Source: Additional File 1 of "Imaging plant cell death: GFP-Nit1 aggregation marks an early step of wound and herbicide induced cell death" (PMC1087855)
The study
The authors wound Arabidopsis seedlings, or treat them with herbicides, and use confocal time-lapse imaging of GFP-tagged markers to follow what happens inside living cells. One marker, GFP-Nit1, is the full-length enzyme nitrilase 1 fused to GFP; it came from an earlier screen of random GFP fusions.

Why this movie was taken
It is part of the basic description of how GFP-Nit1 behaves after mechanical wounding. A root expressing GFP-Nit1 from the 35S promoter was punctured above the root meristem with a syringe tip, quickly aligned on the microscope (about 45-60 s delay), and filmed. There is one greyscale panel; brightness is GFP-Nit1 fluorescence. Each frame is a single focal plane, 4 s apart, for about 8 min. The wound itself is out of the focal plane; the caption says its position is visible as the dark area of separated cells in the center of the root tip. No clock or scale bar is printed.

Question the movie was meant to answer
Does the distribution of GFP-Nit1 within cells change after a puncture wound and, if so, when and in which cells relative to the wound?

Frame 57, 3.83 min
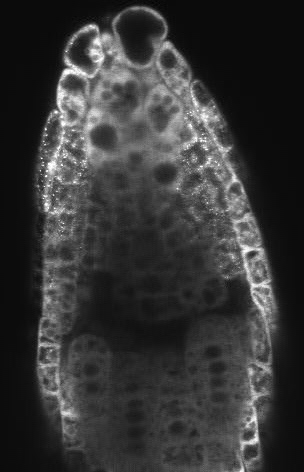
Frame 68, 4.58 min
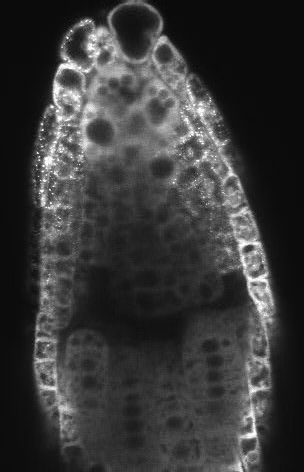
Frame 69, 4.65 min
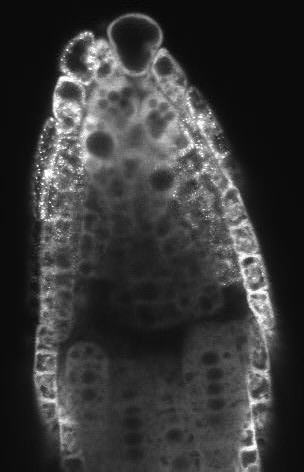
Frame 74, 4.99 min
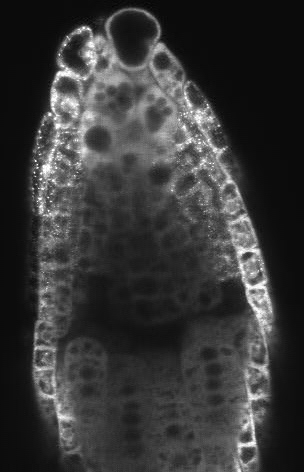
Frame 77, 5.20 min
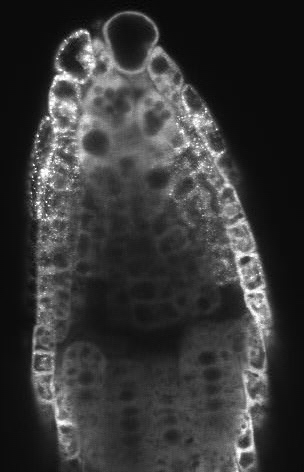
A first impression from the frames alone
Some of the brightest cells stay smooth while dimmer neighbours form puncta. Seen: outer cells between the punctate zone and the gap keep a strong, mostly diffuse GFP-Nit1 signal to the end, while the dimmer inner cells beside them are full of puncta. Inference: if brightness reflects enzyme concentration, overexpression above a solubility limit cannot by itself decide which cells cluster. A cell-specific signal, such as pH, redox, calcium or loss of contact with damaged cells, must add to it. Inner cells look dimmer partly because of tissue depth, so true concentrations need correction.

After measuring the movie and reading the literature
Enzyme brightness does not separate clumping root cells
In two wounded roots, cells that packed a fluorescent enzyme into granules and cells that left it spread out overlapped in enzyme brightness, so brightness did not clearly separate the two groups, although a weak effect remains possible.

A puncture wound makes GFP-Nit1 leave the cytosol and form granules. The first reader saw bright outer cells stay smooth beside dimmer granulated ones and argued that overexpression alone cannot choose the responders.

What could not be tested comes first: depth-corrected enzyme concentration, lines of different expression, other focal planes of this movie, and any pH, redox, calcium or viability signal. The cause is untested.

The observation holds for 2 of 4 outer cells. O1 and O2 finish with no more spots than at the start, while all three inner neighbours rise from none to 3-4 per 400 pixels. O3, beside the gap, gains dots along its edge, against the claim. O4 is unreadable: spots added artificially were mostly missed there, and fewer than half were found even in O1 and O2. The contrast in brightness also grows during the movie; O3 and O4 brighten as granulating cells lose diffuse signal, and O4 began as one of the dimmest.

Depth confounds outer against inner cells. Comparing the two flanks is fairer: four left-flank cells starting at 123-141 granulate, while O1 and O2 at 139 and 133 do not. Starting brightness did not significantly predict puncta in 11 cells (rho 0.28, p 0.40).

Additional File 3 gives a second root, projected through depth, whose granules later dissolve so that each cell's diffuse signal can be read. All 12 smooth cells fall within the brightness range of the 10 granulated cells. In 14 touching pairs the granulated cell is brighter in 7, or in 6 at the last time point. Four pairs I chose earlier mostly went the other way: the granulated cell was brighter in 3 of 4. With the loosest spot threshold, bright-end signal does correlate with puncta at one time point (rho 0.53, p 0.01), and every correlation is positive. A weak effect of amount is therefore possible, and so few cells cannot show equivalence.

I judge that something other than amount mainly selects responders, about 60%. Delay is the strongest form of this: left cells convert in turn and O3 reacts late. Layer identity and damage stay open.

The paper crops the smooth flank from Figure 1C and shows the patchwork in Figure 2C without comment. Its wild-type Nit1 pelleting after bromoxynil already speaks against a fusion artefact for the herbicide response. PMC7042715 reports silent epidermal neighbours after ablation. What is left as new is the per-cell count, from two roots: a modest control with no mechanism.

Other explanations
(a) Delay: smooth cells are later in a spreading response. For: left cells convert in turn, L2 and L3 reach 5.7 and 3.5 late; O3 gains dots late. Against: O1/O2 are still smooth more than 5 min after I2. 50% as contributor; it is one form of the best explanation, not of lasting resistance.
(b) Focal plane or display masking in the main movie. For: single plane, poor spot recovery in O3/O4 and under half in O1/O2. Against: smooth cells also in File 3 projections. 30% as sole cause for the main movie, under 10% for File 3.
(c) Concentration as a modifier. For: positive correlations, one at p 0.01. Against: 7/14 pairs and complete range overlap. 35%. As the only selector (solubility threshold): 10%.
(d) Layer identity (outer right cells perhaps lateral root cap). For: arrangement. Against as sole cause: cap-side right outer cells and left outer cells granulate. 25% as contributor.
(e) Smooth cells damaged and unable to respond: untested; vacuoles round up in O1-O3. 15%.

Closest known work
PMC1087855 (source, opened): same marker and movies; shows the patchwork (Fig 2C) and proposes a motile signal. Left as new: only the count of brightness against granulation (22 cells, 14 pairs in File 3; 11 cells in File 1).
PMC7042715 (nearest other paper, opened, passages): after laser ablation in Arabidopsis roots inward tissues respond most and an ablated epidermal cell's epidermal neighbours do not become flg22-responsive. Same: position-dependent response to damage, outer neighbours silent. Differs: 6 h immune reporters, and there receptor expression level does decide responsiveness.
PMC12187931 (opened, passages): calcium waves from an ablated root cortex cell; candidate signal, no Nit1.
PMC5258727 (opened): cites Nit1 aggregation and S-glutathionylation only.
PMC8360157 (opened): no aggregation passage. PMC12849811 (opened): only a short record available, no match.
Listings only: PMC9273615, PMC9939949, PMC6637149.

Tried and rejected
Automatic patch tracking froze on drifting tissue; replaced by hand keyframes. Spot threshold 0.12 in the main movie gave false baseline spots; raised to 0.22. Granularity standard deviation rejected: walls and vacuole rounding raise it in smooth cells. End-of-movie brightness rejected as concentration: granulation lowers diffuse signal. 'Smooth to the end' rejected for O3, open for O4. My earlier four-pair comparison in File 3 was selective and weighed too favourably; replaced by all touching pairs. File 3 at threshold 20 counts many specks in smooth cells (B1/B2 37/42) but is reported because it goes against the reading.

